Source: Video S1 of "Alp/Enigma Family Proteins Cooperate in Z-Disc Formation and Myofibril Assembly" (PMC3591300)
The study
The authors examine what the Drosophila Alp/Enigma family protein Zasp52 and related proteins do in muscle, using live imaging of embryos and, separately, knockdown, antibody staining and electron microscopy of flight muscle. Zasp52 is known as a protein of myotendinous junctions (muscle attachment sites) and of Z-discs, the borders of the sarcomere that anchor actin filaments.

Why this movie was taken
It is the live recording of embryonic body wall muscles during myofibril formation. A living, otherwise normal embryo at stage 16/17 carries G00189, a viable and functional GFP fusion to endogenous Zasp52 (green). Confocal imaging, 40x oil objective; a single z-section is shown, 241 time points 74 s apart, about 296 min in all. The matching figure has dorsal at the upper left and names the muscles imaged as DO1 and DO2, with DA1 and DA2 sometimes in view. There is no printed clock or scale bar.

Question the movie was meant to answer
How does the distribution of GFP-Zasp52 in the muscles change over this period, where and when, and do the muscles themselves change or move?

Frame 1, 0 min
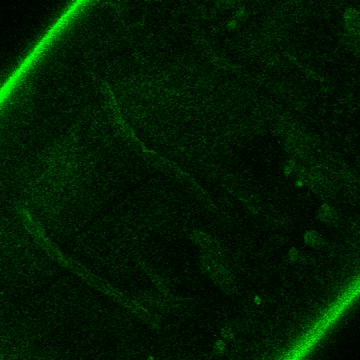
The body wall muscles of this embryo are multinucleate fibres, each made by myoblast fusion. Dorsal oblique muscles such as DO1 and DO2 span a segment and anchor through integrins to tendon cells in the epidermis at the segment borders. These myotendinous junctions must hold before contractile force can be used. Inside each fibre, actin and myosin assemble into sarcomeres bordered by α-actinin-rich Z-discs, and Zasp52, a scaffold that binds α-actinin, serves at both sites. Because the GFP is fused to endogenous Zasp52, the movie can show when and where the protein gathers as myofibrils form.

At the start, Zasp52 is enriched mainly in thin, slightly jagged lines running from dorsal toward ventral, across the embryo's long axis and repeating about a segment apart. They are probably rows of muscle ends meeting at segment borders. Between them the presumed muscle bodies carry only a faint haze, with no periodic stripes, so ordered Z-discs are not yet detectable; a single plane and weak signal could hide early ones. Attachment sites therefore appear to have concentrated Zasp52 before visible striation. The intense margins are probably eggshell autofluorescence. The round bodies toward ventral form small groups about a segment apart, as the four lateral transverse muscles of each hemisegment (PMC3002276) would if the plane cut them across, so they too are probably Zasp52-containing muscle, although their identity is not proven.

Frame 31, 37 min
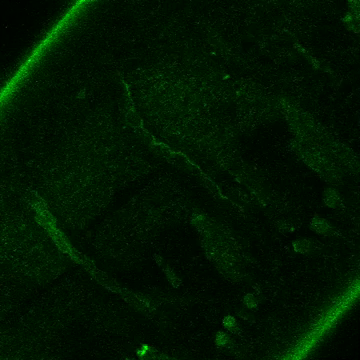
The muscle attachments persist through this interval, and Zasp52 stays concentrated there while ordered Z-discs remain undetectable. The middle row of junctions is more sharply defined than at the start, as a thin zigzag, but this is not steady accumulation: both main rows look crisp at 12 and 31 min and fainter or broader in between. At 37 min the neighbouring row appears as a wide band, probably because the junction surface is cut obliquely. Changing tilt or depth in the single plane therefore explains the fluctuation better than rapid Zasp52 loading and loss.

The middle row was smooth at 12 min and is jagged again by 25 min. Muscle ends on either side may be pulling unevenly on their shared anchor, although a different depth could give the same change. Both rows have also shifted slightly along the embryo's long axis without separating. The muscle bodies intermittently show faint lengthwise texture, possibly early actin bundles carrying Zasp52, but no repeating cross-stripes.

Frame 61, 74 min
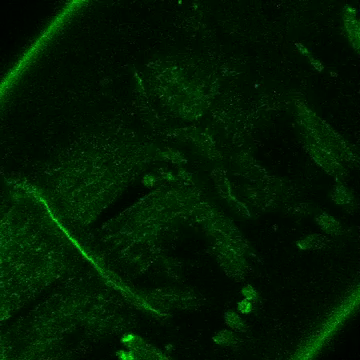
The muscles probably begin to shift against a fixed optical plane, while their attachments stay rich in Zasp52. At 49 min both main junction rows are bright and smooth and lie slightly displaced, but by 56 min they are dim and largely back in place. Such a reversible change fits tissue moving through the plane, perhaps with a brief contraction, better than loading and loss of Zasp52. At 74 min one row is a sharp, nearly straight line, while the middle row survives only as fragments. The middle junction has probably tilted or moved in depth; a single frame cannot exclude detachment.

The muscle bodies now show finer streaks and puncta, mostly along the fibre axis, and a dark gap separates neighbouring fibres more clearly. Zasp52 may be gathering on early myofibrils, but regular cross-stripes are still not resolved, and depth affects this texture too. Round bodies that appear by the gap from about 49 min could be mobile cells such as hemocytes, though their identity is unknown.

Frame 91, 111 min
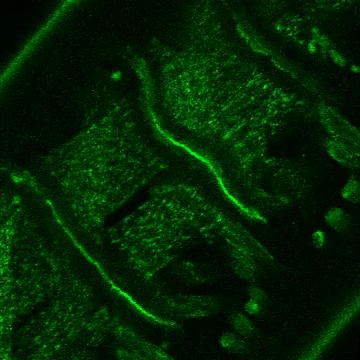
The muscles are probably now collecting Zasp52 along their assembling myofibrils. From about 80 min the fibre bodies become steadily more granular, and by 111 min bright puncta and short streaks line up along the fibre axis, most clearly in the muscle beyond the middle junction. Such aligned puncta could be Z-bodies, the small α-actinin-rich precursors of Z-discs, being added to actin bundles. Several muscles change together over many minutes, which favours real assembly, although regular cross-stripes are still not clear.

The middle attachment is back one time step after 74 min, as a sharp continuous line, so its loss was not detachment. It is broad and wavy in most views from 79 to 98 min, then a thin line again; the neighbouring row also broadens at 86 min and sharpens by 92. Junction depth or tilt probably explains these switches. In matched single-line views the middle attachment is about a quarter brighter at 111 than at 75 min while the eggshell fades, so attachments are probably gaining Zasp52 too.

At 105 min the body wall shifts by roughly a quarter of a segment, mostly toward ventral, and returns within one time step. A fibre at an angle to its neighbours appears between the junctions, and a brighter one in the next segment. Such a brief view reveals another muscle layer rather than sudden recruitment.

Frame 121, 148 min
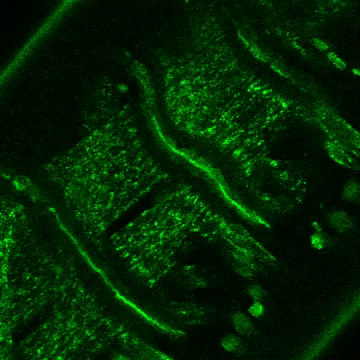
The muscles are gathering Zasp52 into larger, more discrete clusters along their developing myofibrils. By 148 min the fine grain of 111 min has given way to brighter, more widely separated puncta over a darker background, in several fibres on both sides of the middle junction. The coarser pattern is already emerging at 123 to 130 min and is clearer when the fibres return to the plane, so it is unlikely to be only a focus effect. Fusion or growth of Z-bodies could produce it. Many puncta lie in rows along the fibre axis, but they do not yet form continuous cross-stripes, so neighbouring myofibrils are probably not in register.

At 136 min the middle junction and much of the nearby muscle vanish, while the neighbouring junction stays visible but displaced. Everything is back one 74 s step later, then parts are displaced or lost again between 139 and 142 min and recover. These are repeated brief movements without detachment, possibly through muscle contraction. The attachments remain rich in Zasp52 with no sustained gain, so the clearer change is within the fibres.

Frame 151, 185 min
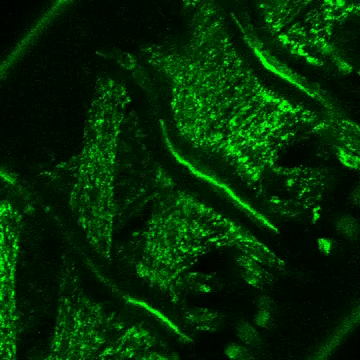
The body wall is now shifting repeatedly and reversibly, carrying different muscle layers through the optical plane. The largest movement comes at 160 min: within one 74 s step the middle attachment slides about two fifths of a segment along the embryo's long axis and about a fifth toward ventral, and by the next frame it has returned. At 157 and 184 min the neighbouring attachment is briefly bent into a kink. The embryo's own muscle contractions probably drive the shifts, though rolling within the eggshell is possible; in other embryos, brief myogenic twitches begin at stage 16 and nerve-driven bursts follow (PMC3631234).

The fibre at an angle to its neighbours, first glimpsed at 105 min, is in view in many frames from about 154 to 166 min, absent from about 173 to 179 and back by 180 to 185. A separate overlapping muscle explains this better than a fibre turning; whether it is a DO or DA muscle is uncertain.

The attachments hold throughout. At 173 to 179 min they resolve into paired, partly broken lines, probably Zasp52 at muscle ends on either side of the shared tendon anchor, so the earlier broad bands may partly reflect two rows rather than only tilt.

Within the fibres, Zasp52 clusters form dense lengthwise rows at 185 min, suggesting continued myofibril assembly, but still without clear cross-stripes. Their added brightness largely tracks depth.

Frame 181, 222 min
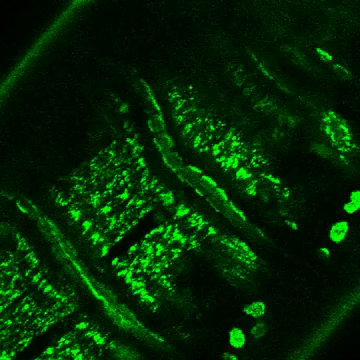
The muscles are probably still consolidating Zasp52 into larger clusters along their myofibrils. At 216 min, when the muscle beyond the middle junction returns to a view much like that at 191 min, its fine, dense rows have become coarser, brighter clumps on a darker background, and the fibres on the near side match. Growth or lateral merging of Z-bodies could explain this. Clumps line up across the fibre at the muscle ends, and in the muscles between the two rows they begin to recur along the fibre, weakly, about every sixth of a segment. This may be a first sign of Z-bodies coming into register, but continuous cross-stripes are not yet clear.

Between 191 and 197 min the body wall shifts abruptly, probably by contraction or rolling, and the angled fibre disappears and stays out of view, consistent with a separate layer. The dimming at 197 min recovers, so it reflects depth rather than Zasp52 loss.

The attachments hold. Their sharp single lines become paired lines with thin cross-bars, merge into a broad band at 216 min, then separate again. The box-like compartments may be individual tendon cells between opposing muscle ends, refining the paired-line reading, though this marker alone cannot identify them.

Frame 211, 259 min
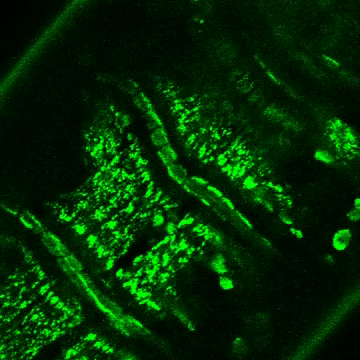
The body wall now swings back and forth past the fixed plane, probably through the embryo's own contractions, while Zasp52 stays at the attachments and in the myofibrils. At 228 and 247 min long stretches of fibre and the angled fibre fill the view; at 234 min almost everything dims, recovering by 240. The angled fibre is therefore still present, and its coming and going with depth suggests a deeper layer, plausibly a DA muscle.

The middle attachment follows the same rhythm: one continuous line whenever more muscle is in view, box-like compartments at the other depth. Muscle ends may meet closely deeper in and flank tendon cells nearer the epidermis.

In matched views, the clusters at 247 min look coarser and brighter than at 228, but 259 differs little from 222. Consolidation is thus slow at most. Zasp52 still lies mainly in lengthwise rows of puncta and short streaks; between the two attachment rows the clusters recur about every sixth of a segment, but only in patches, so neighbouring myofibrils are probably just partly in register.

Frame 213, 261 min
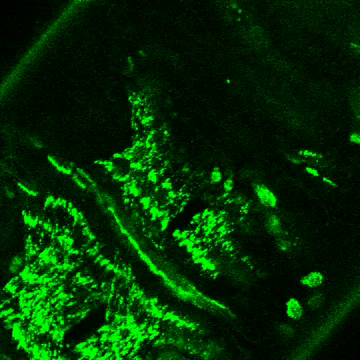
The body wall probably makes an abrupt movement driven by its own muscle contractions: little changes by 260 min, then within one 74 s step it slides about half a segment along the embryo's long axis. The eggshell stays put, so the embryo moves inside it. The clumped muscle ends, the gap between fibres and nearby round bodies travel together, which shows that the attachment now in the centre is the neighbouring row, not the middle one. That row remains intact and is now largely a single line; only a few fragments of the middle junction are likely still in plane.

In the travelling muscle, Zasp52 clusters now line up as bars across the fibre, about a sixth of a segment apart. They are probably Z-discs of neighbouring myofibrils coming into register; fixed muscles are unstriated at stage 16 and striated at stage 17 (PMC9886281). The new view probably helps reveal them, since the same spacing was only patchy before. It has not tightened, so these fibres probably slide passively, pulled or rolled by contraction elsewhere.

The next segment's muscles slide into view with denser, brighter Zasp52 clusters and thin strands crossing at an angle, probably another layer. Such rapid change reflects depth rather than new Zasp52.

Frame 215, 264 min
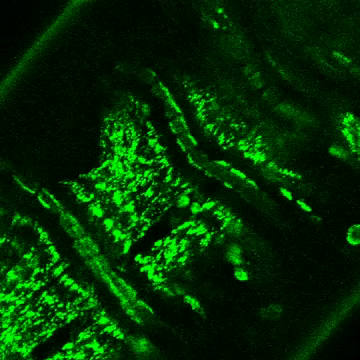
The body wall is sliding back along the embryo's long axis inside a stationary eggshell, undoing just over half of the jump at 261 min. It shifts in two similar steps, by roughly a quarter of a segment in all, so the return is slower than the jump. Elastic recoil after a contraction or contraction elsewhere could drive it, as these fibres show no clear shortening.

The middle junction starts to reappear at 263 min and by 264 is an intact chain of box-like compartments with clumped muscle ends on both sides, so its loss was displacement, not detachment. The neighbouring row, followed through every frame, changes from a single line to boxes between 263 and 264. One junction can therefore show both forms, as depth or tilt predicts.

The angled strands in the next segment vanish, as expected of another layer. In the muscles between the rows, Zasp52 clusters remain arranged as bars across the fibres, still about a sixth of a segment apart, while along the gap they form neat beaded lengthwise rows. The bars survive the change of view, which favours early Z-discs in partial register over a chance alignment, though they are broken and uneven.

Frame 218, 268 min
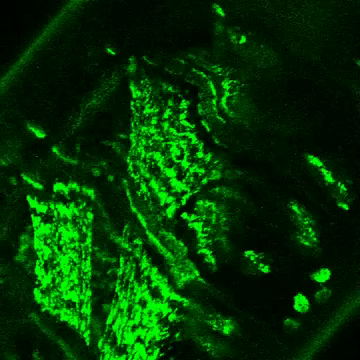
The embryo probably makes another strong, contraction-driven movement, this time with twisting or bending. Little changes through 266 min, then within one 74 s step the muscles slide just under half a segment along the embryo's long axis inside a stationary eggshell. The two attachment rows no longer move as one sheet: one becomes partly a single line, while the other is shorter in the plane, bent into a curve, and about a fifth of a segment closer to its neighbour. In the muscle between them the Zasp52 cross-bars also draw together, from about a sixth to about a seventh of a resting segment apart. Both changes fit sarcomeres and segment shortening by roughly a fifth to a quarter, so this muscle is probably contracting, although a tilted section or movement during the scan could mimic it.

In the next segment, a broad, blunt-ended muscle and a fan-shaped neighbour appear, with a wide gap between them. Their oblique course resembles that of the angled fibre seen earlier, so they probably belong to the same layer. Their intense Zasp52 reflects this new view, not sudden recruitment. Along their edges, Zasp52 marks parallel, finely beaded strands, probably myofibrils. Bright clumps remain at the blunt muscle ends.

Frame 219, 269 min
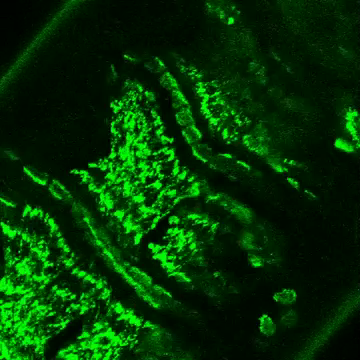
The embryo is probably relaxing out of the contraction and twist of 268 min. Within one 74 s step the muscles, the gap between them and the nearby round bodies move back along the embryo's long axis, by about a fifth of a segment at one attachment row and over a third at the other, while the eggshell stays put. The two rows regain their spacing, and the Zasp52 cross-bars in the muscle between them return to about a sixth of a segment apart. The muscle has therefore probably lengthened again, by relaxation, elastic recoil or a pull from neighbouring segments.

Both attachments have held. The row that was a shortened, broken curve is again a longer chain of box-like compartments with clumped muscle ends on both sides, although part of it remains bent, so the twist may be only partly undone. The other row combines a long single line with a few boxes, which fits a tilted section.

In the next segment, the blunt-ended muscle and beaded strands give way to fibres closer to the long axis. Untwisting or a change of layer could explain this, but myofibrils would hardly be rebuilt in 74 s. Zasp52 clusters there and between the rows form broken bars across the fibres, probably Z-discs in partial register.

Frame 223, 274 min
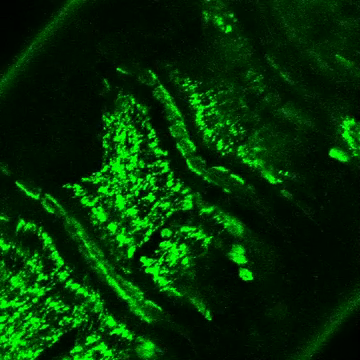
The body wall is settling after the strong movements at 261 and 268 min, now only creeping along the embryo's long axis by about a tenth of a segment in all. Both attachment rows and the muscles between them travel together at similar spacing, so this is whole-body displacement, without visible fibre shortening. At 270 min one row and the nearby fibres extend further and different round bodies appear, but this reverses by 271, as expected of a brief change in depth or tilt. Four of those bodies lie in a neat row, as the four lateral transverse muscles of a hemisegment would if cut across.

The attachments hold. Compartments reappear beside the single line without replacing it, again consistent with a tilted section. A dark strip lies between each row and the clumped muscle edges on both sides. My reading of the boxes as junctions directly flanked by muscle ends is therefore uncertain: the fibres may dip out of plane, or Zasp52 may outline epidermal cells.

Along the gap Zasp52 forms beaded lengthwise rows. Elsewhere in the same muscles its clusters keep forming bars across the fibres at an unchanged spacing of about a sixth of a segment, with no clear gain, so the probable Z-disc alignment is stable over these minutes.

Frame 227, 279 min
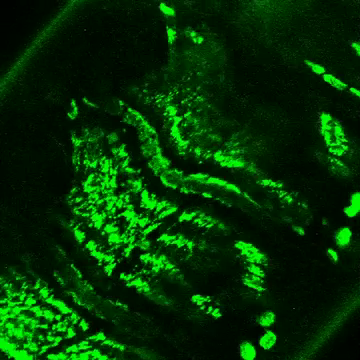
The body wall probably makes a third abrupt, contraction-driven movement, again with twisting or bending. It barely drifts until 278 min, then within one 74 s step both attachment rows and the muscles between them slide together by roughly a fifth of a segment along the embryo's long axis, while the eggshell stays put. Neither the distance between the rows nor the spacing of the Zasp52 cross-bars in the muscle between them changes clearly, so these fibres probably moved without shortening; contraction elsewhere could be pulling or rotating them.

The rows tilt differently. The compartment chain stays intact but bends more strongly and extends further on one side, whereas the partly single line, already opening into compartments by 278, becomes dim, broken fragments. Its flanking muscles move with it, which favours displacement from the plane over detachment.

Beaded muscle-like pieces in the next segment and many round bodies appear suddenly, as expected of a new section. The Zasp52 cross-bars now stand out better than in any earlier view, about a sixth of a segment apart in the muscles between the rows, and several run most of the way across a fibre. They are probably Z-discs aligned across neighbouring myofibrils. The new angle helps expose them, since the same spacing was present before the movement.

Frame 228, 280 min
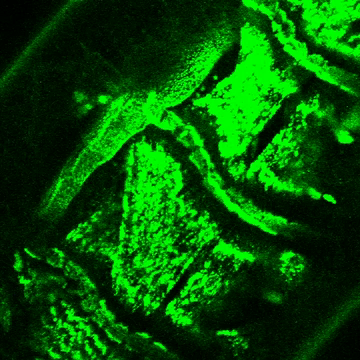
The embryo probably rolls or twists, driven by its own muscle contractions: within one 74 s step the attachment rows shift mainly toward ventral, bringing new dorsal muscle into the plane while the eggshell stays put. If the rows kept their order, the faded one is again an intact chain of compartments, so it had left the plane rather than detached, and a third row is now visible one segment further on.

The segments change length in opposite ways. Beyond the recovered row, Zasp52 cross-bars lie only about three fifths as far apart as at 278 min, while the recovered and central rows have spread by roughly a tenth to a fifth. Sarcomeres contracting in one segment and stretching its neighbour would explain both, although an oblique section or movement during the scan could contribute.

Along the dorsal edge, two long, smooth-sided fibres narrow and meet at the end of the central row. This end-to-end join at a segment border suggests dorsal-most body wall muscles, perhaps DO1 or DA1, rather than a continuous heart tube. Their Zasp52 forms fine, closely spaced puncta, possibly Z-bodies or early Z-discs, unlike the coarse clusters in neighbouring fibres.

The broad muscles' intense Zasp52 must mostly reflect the new section, and saturation hides their internal order.

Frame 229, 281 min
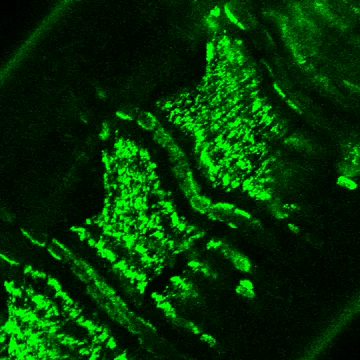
The embryo probably relaxes or rolls partly out of its 280 min posture: within one 74 s step the long dorsal fibres leave the plane almost completely while the eggshell stays put. Most of the shift toward ventral remains, so only depth and body length have clearly changed back. The three attachment rows all remain recognizable, so this is displacement rather than detachment. They do not move as one sheet: the outer two shift inward relative to the middle one, leaving each pair closer by very roughly one sixth. This brings the first pair back to about its spacing before the roll, so it reads as recoil from stretch more than as new shortening. In the muscle beyond the first row, the crowded Zasp52 cross-bars have spread apart again, as relaxing sarcomeres would; a changed tilt remains possible. The middle row is now a broad chain of compartments, while the third is reduced to thin dashes.

The broad muscle beyond the middle row, saturated at 280 min, now shows separate Zasp52 puncta and short streaks, many lined up lengthwise, with larger clumps at its ends. Such rapid dimming reflects depth, and the myofibrils were probably unchanged beneath the glare. Between the first two rows, the clusters form clear bars across the fibres, about a sixth of a segment apart, probably aligned Z-discs.

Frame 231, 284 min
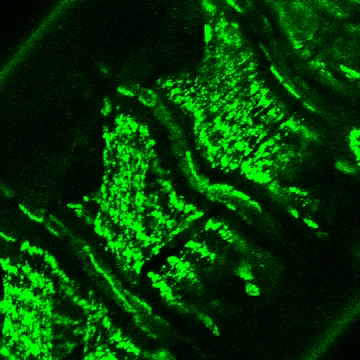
The body wall is drifting steadily rather than jerking. In two similar steps the three attachment rows and the muscles between them move by roughly a tenth of a segment along the embryo's long axis, and about as far back toward dorsal. The eggshell stays put and the row spacing changes little, so this looks like relaxation or slow rolling, without clear fibre shortening.

The plane now separates two muscles that the glare had merged. On the near side of the middle row, a narrow fibre carries beaded lengthwise rows of Zasp52 oblique to the embryo's axis, while strands beside the gap run closer to that axis. A similar oblique fibre emerges in the next segment, so this is probably segmentally repeated layering of different muscles, perhaps DO and DA. It supports the separate-muscle reading of the angled fibre at 160 min.

Both nearer attachments hold, part of each compartment chain giving way to a sharp line, as a depth change predicts. In the muscles between these rows, Zasp52 clusters remain arranged as bars across the fibres about a sixth of a segment apart, probably Z-discs in partial register, though the oblique fibre shows none clearly.

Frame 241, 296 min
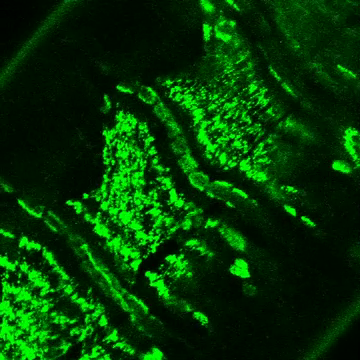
The body wall has come to rest near its new posture, with no further abrupt movement. All three attachment rows stay within a few percent of a segment of where they were, and a slow tilt or change in depth probably explains what remains. Around 290 min the muscle beyond the middle row and the third row partly leave the plane, then largely recover by 294, so neither is losing Zasp52. In the middle row, most of the sharp line gives way to compartments by 290 min while the junction barely moves, again as depth predicts. The oblique fibre in the near segment also blends into a broader field of clusters.

Zasp52 ends the recording at intact attachments and in coarse clusters along the fibres. In the muscles between the first two rows, and in the next segment, many clusters are lined up as bars across the fibre, about a sixth of a segment apart. Compared with the early faint haze, this supports gradual gathering on assembling myofibrils, followed by partial alignment into probable Z-discs. The bars are broken and uneven, and the muscle beyond the middle row shows mostly lengthwise rows, so register is either incomplete or partly hidden by this plane and saturation.

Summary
Embryonic body wall muscles transmit force through attachments at the segment borders, and their contractile units are built around actin anchored at Z-discs. Zasp52 is known from both sites. Here it starts in thin lines at segment borders, with only haze in the fibres (0 min). From about 80 min, lengthwise streaks and puncta appear along the fibres, and by 148 min they are distinct. By 216 min they are coarse clumps, probably as Z-bodies grow or merge on myofibrils. A weak repeat along the fibre is detectable by about 222 min, and from 261 min clusters form broken bars across several fibres, about a sixth of a segment apart. These are probably Z-discs of neighbouring myofibrils coming into register. Zasp52 persists at the segment borders, whose lines often appear as chains of compartments.

Reversible displacements are visible from about 49 min. Abrupt ones within one 74 s step occur at about 105, 136, 160, 261, 268 and 279 to 281 min, while the eggshell stays put. Embryonic contractions probably drive them. The rows return each time, so no lasting detachment is seen.

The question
The movie answers it largely. Zasp52 marks segment borders first, then accumulates along the fibres as puncta, clumps and finally cross-bars: 0, 111, 148, 222 and 279 min show the order. The borders gain too: in matched single-line views the middle one brightens more than twofold between 12 and about 105 min, then changes less. The eggshell fades meanwhile, arguing against a general brightness increase. The muscles clearly move, and some probably shorten: at 268 min the cross-bars and the rows both draw together by about a fifth to a quarter and recover by 269; at 280 min bars in one segment are about two fifths closer and the neighbouring segment looks stretched. Tilt or movement during the scan could contribute. One plane, shifting depth and late saturation leave exact amounts, the start of alignment and its completeness open. Muscle identity is unconfirmed.

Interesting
1. Compartments at segment borders (264, 296 min) lie across a dark strip from the clumped muscle ends. They may be tendon or other epidermal cells containing Zasp52, making the end clumps candidate attachments. Moderate confidence. Test: z-stacks with βPS integrin and a tendon marker such as Stripe, plus tissue-specific Zasp52 knockdown.

2. The muscles seem to contract while their Z-discs are still only partly aligned, and the bars report the shortening (268, 280 min). Contraction might help align them. Moderate confidence for shortening, low for a causal role. Test: fast z-stacks with a membrane marker, and Zasp52 imaging in embryos whose muscles are paralysed.

3. Round bodies on the ventral side form groups of about four per segment and brighten severalfold while the eggshell fades. They are probably lateral transverse muscles cut across, not autofluorescence; the bodies near the gap may be something else. Moderate confidence. Test: z-stacks with muscle myosin and a marker of these muscles such as apterous, with embryos lacking GFP as controls.

